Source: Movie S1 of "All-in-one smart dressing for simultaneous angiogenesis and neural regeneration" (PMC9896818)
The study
The authors make a light-crosslinked hydrogel wound dressing carrying cobalt-releasing particles (VZ), the chemokine CXCL12 and two plant compounds, ligustroflavone (Lig) and ginsenoside Rg1. They test it on cultured cells and on rat skin wounds, including whether its components affect neural differentiation of bone marrow-derived mesenchymal stem cells (BMSCs).

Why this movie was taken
It is the control for a calcium test of cultured rat BMSCs. By the methods, control cells had PBS and the others VZ + Lig + Rg1, for 7 days; that this file is the PBS group is inferred from its caption. Cells were loaded with Fluo-4 AM (green, brighter when intracellular calcium rises); the grey image appears to be transmitted light. One panel, laser scanning confocal. Once the signal was stable, 4.1 mg/mL KCl was added and cells were recorded for 3 min at 10 s intervals. The file has 13 frames; whether it covers the full recording, and which frame follows KCl addition, is not stated. No clock or scale bar.

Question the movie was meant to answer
Does the calcium signal of control cells change when KCl is added, and if so in which cells and by how much?

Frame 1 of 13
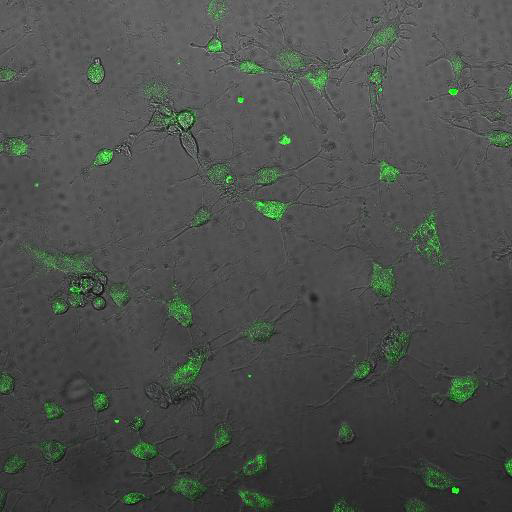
These are rat bone marrow stromal cells, probably the PBS-treated group, and the test asks whether depolarisation can drive calcium into them. A resting cell keeps cytosolic calcium near 100 nM by pumping it out across the plasma membrane and into the endoplasmic reticulum. The added KCl, about 55 mM, should collapse the potassium gradient and depolarise the membrane. Cells with enough voltage-gated calcium channels, as in neurons, should then brighten within seconds. If the KCl is added on top of normal medium, it also raises osmolarity by about 110 mOsm/L and should draw water out of the cells.

Nearly all cell bodies already carry moderate, grainy Fluo-4 signal, so they have taken up and cleaved the dye. Differences between cells may reflect dye load, thickness or focus as much as calcium, because Fluo-4 is not ratiometric; each cell must be compared with itself. Many cells have plump bodies with thin, branched processes, some reaching neighbours, and a few are broadly spread. That looks neuron-like, but critics of neural induction of stem cells argue that such shapes can come from retraction of the cytoplasm (PMC8187441), so shape does not prove excitability. A clump of rounded cells and the small, intensely bright bodies may include dying cells or fragments. Whether KCl is already present cannot be told, so this is a starting reference rather than a proven resting baseline.

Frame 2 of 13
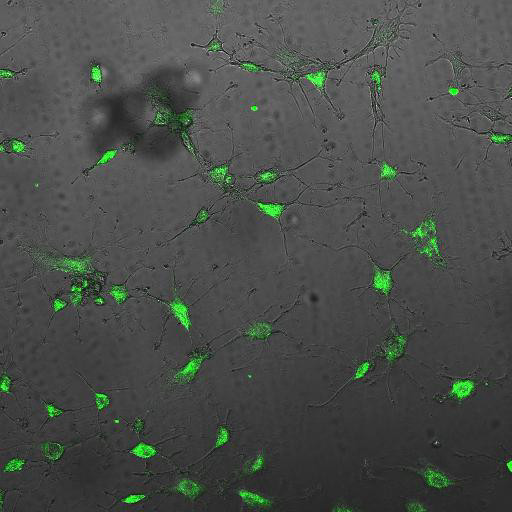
The cells shrink and their Fluo-4 signal jumps in one step, most simply because KCl has just arrived. Three quarters of the cell bodies lose at least a tenth of their lit area, by about a quarter at the median, and brighten about 1.8-fold within it. The transmitted image shows the same shrinkage: plump bodies draw in and turn angular between fixed processes, and rounded cells beside the clump lose their smooth outline. Water loss into fluid made hyperosmotic by the salt would do this in seconds; in corneal cells, 130 mOsm/L of added solute shrinks cells and also raises their calcium (PMC10380586).

Shrinkage also concentrates the dye, perhaps 1.4-fold, so brightness overstates any calcium rise. Still, signal summed over each whole cell gains about 30% at the median, so calcium probably rises too, through voltage-gated channels or an osmotic route. The triangular cell near the centre instead keeps its summed signal, so shrinkage could explain its brightening.

Several cells along the top dim, including a compact one, whereas the long spread cell beside the clump brightens. Place rather than shape separates them, so a local focus change or thinning out of the optical section may contribute. Processes look sharper, but the bare substrate between them hardly changes, so a focus shift alone fits poorly.

Fluid flow accompanies this step: one loose bright body moves, two others, a rounded cell and a debris clump disappear, and a blurred mass drifts in above the upper-left cell group.

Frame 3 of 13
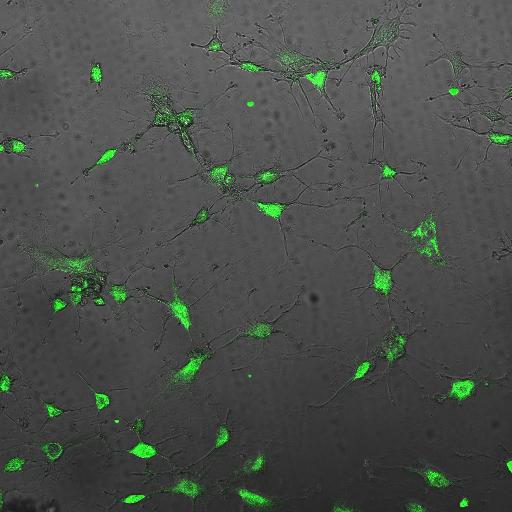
The Fluo-4 rise is still building. Signal summed over each cell climbs a further 7% or so at the median, and about 20 of 48 cells gain more than a tenth, among them the bright compact cell near the lower left, the small spindle cell in the lower right and the bipolar cell below the centre. Their bodies stay as small as in the previous frame, so more shrinkage does not explain the extra signal. Continued calcium entry, or release from the endoplasmic reticulum, would, although small focus changes can add to it.

The response differs between cells. The triangular cell near the centre barely changes, while a spread cell among the group at the top more than doubles its signal, back to about its first level, as its triangular neighbour below gains only slightly. That is the sharpest single-cell change here and may be a local calcium rise, but this cell had dimmed in the step before, so returning focus is possible.

The medium is still moving: a loose bright body drifts, another appears near the lower edge, and the blurred material above the upper-left cell group has gone. Those cells prove intact, with processes, one running toward a spindle-shaped neighbour; their Fluo-4 signal changed little when uncovered.

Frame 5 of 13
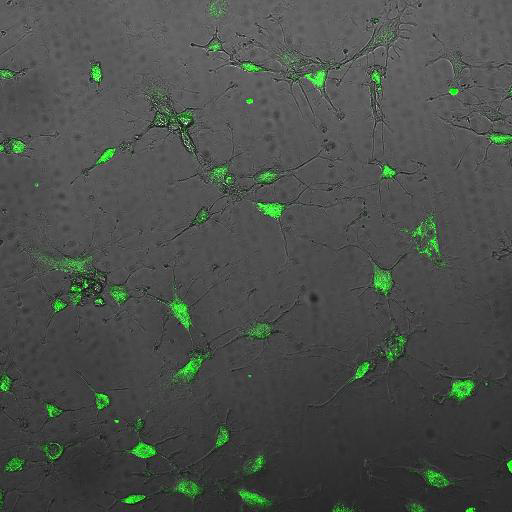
The cells pass their peak over these two steps and begin a slow decline. Most reached their highest summed signal at frame 3 or 4, about 20 to 30 s into the recording at 10 s per frame, and the median has slipped about 5% from frame 3. The bright compact cell near the lower left, the elongated cell beside the clump and the four-sided cell right of centre turn from nearly solid to grainier signal. Calcium pumps returning ions to the endoplasmic reticulum or out of the cell would do this, and slight re-swelling of the bodies would dilute the dye as well.

Cells do not fade together. The spread cell that had doubled among the group at the top stays bright for one more frame and then loses nearly half its signal, a transient of about 20 s, while a faint cell at the upper edge keeps gaining. Uniform bleaching would not produce opposite changes, though focus could still affect these thin cells.

Some cells, such as the large patchy triangular one and a ring-shaped one at lower left, hold signal around dark interior regions. Their dye may partly sit in organelles, where it would report cytosolic calcium poorly.

The medium still seems to be moving a little: a loose bright body now lies at the lower edge, and blurred debris has cleared from the lower-left corner.

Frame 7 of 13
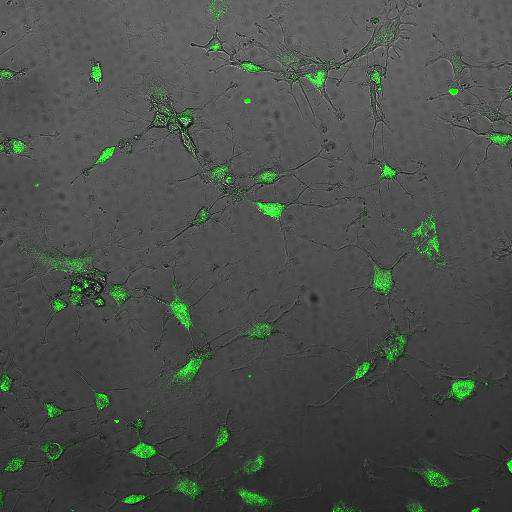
The cells continue their slow decline from the peak, with no new calcium rise across these two steps. Average brightness within the bodies falls about 8% at the median, but signal summed over each cell falls only about 3%. The elongated cell beside the clump and several compact cells near the lower left become duller or grainier, while the triangular cell near the centre and the rounded cell at lower right change little. No cell flashes and no signal passes between cells joined by processes.

Because brightness drops more than the summed signal, part of the fade is probably dye spreading through bodies that are slowly regaining water, with calcium clearance on top. Bleaching is not excluded, but a small bright particle near the lower left stays level, and faint cells at the upper edge gain slightly, so it is unlikely to dominate.

In other work, mesenchymal stem cells can show spontaneous calcium oscillations fed by release from the endoplasmic reticulum, though some stay silent for 20 minutes (PMC5397732). None is evident here, but this interval is too short to exclude them.

The medium has probably calmed, since the loose body in the upper half drifts only slightly and the one at the lower edge only shifts sideways.

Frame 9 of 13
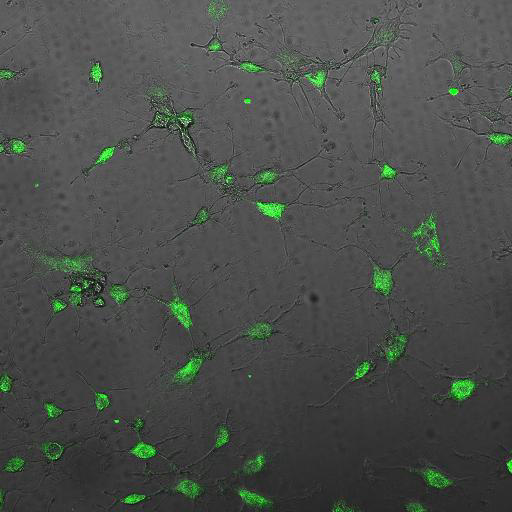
The attached cells hold their Fluo-4 signal almost constant over these two steps, so calcium entry and removal are probably close to balance. The triangular cell near the centre, the small star-shaped cell to its right and the large patchy cell keep nearly the same brightness and pattern. Summed signal falls only about 2% at the median and brightness about 5%, which is too little to separate calcium loss from slight re-swelling, bleaching or focus. No cell brightens clearly, and no signal spreads along the processes.

The balance is struck well above the starting level: most bodies remain about one and a half times as bright as in the first frame, and still smaller. Lasting shrinkage, which keeps the dye concentrated, accounts for part of this. In excitable cells, prolonged high potassium can also leave a calcium plateau, because some L-type channels inactivate slowly; that could supply the rest, but Fluo-4 brightness alone cannot divide the two. The decay has slowed, as expected of cells settling after one stimulus rather than meeting a new one.

The loose body at the lower edge has gone, probably carried by residual flow, while the upper one stays nearly still.

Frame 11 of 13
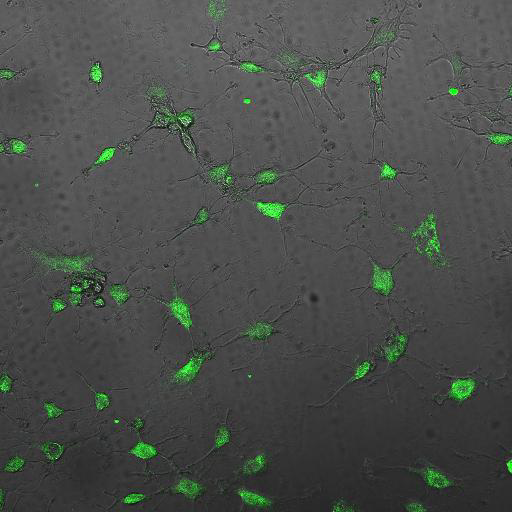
The cells again keep their calcium signal nearly level, with no clear rise in any cell body and nothing travelling along the processes that link them. The triangular cell near the centre, the small star-shaped cell to its right and the ring-shaped cell at lower left hold their brightness within a few percent. The large patchy cell looks slightly duller, no more than bleaching, focus or dye dilution could produce. In the patchy and ring-shaped cells, the signal still surrounds the same dark regions, which supports a lasting difference in dye location or cell thickness rather than a moving calcium wave.

The bodies have regained only part of their lost area, so water and ions are probably returning slowly. High external potassium chloride could help, because entering potassium and chloride bring water with them; this is a guess, as no ion flux is reported here.

Processes neither retract nor swell visibly, so the cells show no gross sign of injury from the medium they are in. If frames are 10 s apart, about 80 s have passed since frame 3 without a second shared rise, so the calcium response was a single early step followed by a slow decline.

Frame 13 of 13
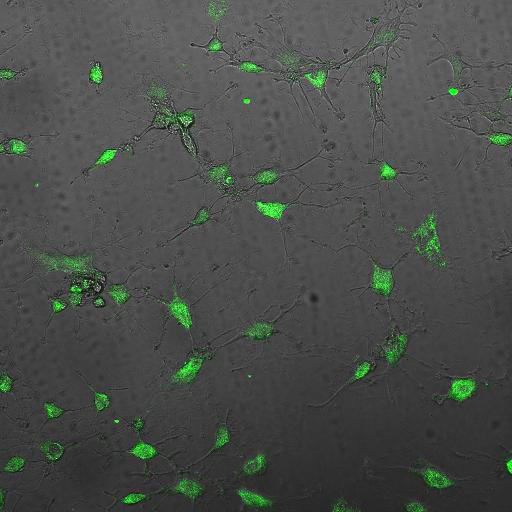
The cells finish the recording with their calcium signal almost unchanged over these last two steps. The triangular cell near the centre, its star-shaped neighbour and the compact cells beside the clump keep their Fluo-4 brightness within frame-to-frame flicker, and no process carries a signal.

They have not returned to where they began. Bodies remain about one and a half times as bright as in the first frame, carry about a quarter more summed signal, and cover about a fifth less area. The response therefore decayed only partly, as incomplete volume recovery with some calcium still held up would produce.

The number of cells involved argues against voltage-gated channels alone. Patch-clamp work finds working L-type channels in about 15% of undifferentiated human BMSCs, and similarly in rat (PMC6669004), whereas about three quarters of these cells brightened by frame 2. Either more cells carry channels after a week in this culture, or a more general effect of the added salt, such as shrinkage and the calcium entry it can trigger, reached nearly all of them.

At 10 s intervals, 13 frames span about 2 min rather than 3, so full recovery could lie beyond the end. The movie shows a broad reaction, but does not prove excitability.

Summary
BMSCs keep cytosolic calcium low by pumping it out or into the endoplasmic reticulum. KCl tests whether depolarisation opens enough voltage-gated channels to overwhelm those pumps, which Fluo-4 would report as brightening; extra salt can also shrink the cells. Times assume 10 s per frame. At 0 s nearly all cell bodies carry moderate signal. By frame 2 (10 s), as fluid moves and loose material is swept away, most bodies contract by about a quarter in area and brighten about 1.8-fold, while some cells along the top dim. KCl probably arrived in this step. Signal still climbs to frames 3–4 (20–30 s), then declines slowly as the bodies regain some area. One spread cell at the top shows a transient of about 20 s. By frame 13 (120 s) bodies are still about 1.5 times as bright as at the start, with about a quarter more summed signal and a fifth less area. No second shared rise follows and nothing spreads along processes, which stay extended. Partial volume recovery with some calcium clearance explains the decline better than bleaching: some faint cells gain signal meanwhile and a small bright particle does not fade.

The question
Yes, the signal changes, although the movie does not mark KCl addition. Of 48 cell bodies measured, 37 brighten by more than 20% between frames 1 and 2 and 7 dim. Summed over each cell, signal rises about 1.3-fold at frame 2 and 1.4-fold at frame 3. The treated culture's movie shows the same sharp step, with shrinkage, after two unchanged frames, which supports a response to the addition. Its cells reach about 2.0-fold in summed signal at their peak, against about 1.4-fold here, but that is one field each. The size of the calcium rise itself stays uncertain, because shrinkage concentrates the dye, some cells reach display saturation, and the control has only one frame before the step. A longer baseline, a ratiometric dye and a positive control such as ionomycin would settle it.

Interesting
Shrinkage and brightening arrive together. I am fairly confident of both, and guess that hyperosmotic KCl drives the shrinkage. In corneal cells hypertonicity alone raises calcium (PMC10380586), so a rise here need not mean excitability. Repeating the test with sodium replaced by potassium at constant osmolarity, with mannitol alone, and with the L-type blocker nifedipine would separate these.

Far more cells respond than the roughly 15% with L-type channels reported in undifferentiated BMSCs (PMC6669004). Many have compact, branched, neuron-like shapes, which could reflect differentiation or retraction under stress, and the shrinkage itself sharpened them. Neuronal and stress markers with patch clamp in the same cells would tell.

The cells that dim at frame 2 lie mainly along the top and include a compact one. Local focus, or thinning out of the optical section, is likelier than a true calcium fall; z-stacks would test this.

The large patchy cell and the ring-shaped cell keep signal around dark regions throughout. It could mean dye trapped in organelles, dye excluded by vacuoles, or uneven thickness. Organelle co-staining and a genetically encoded cytosolic calcium sensor could separate these.

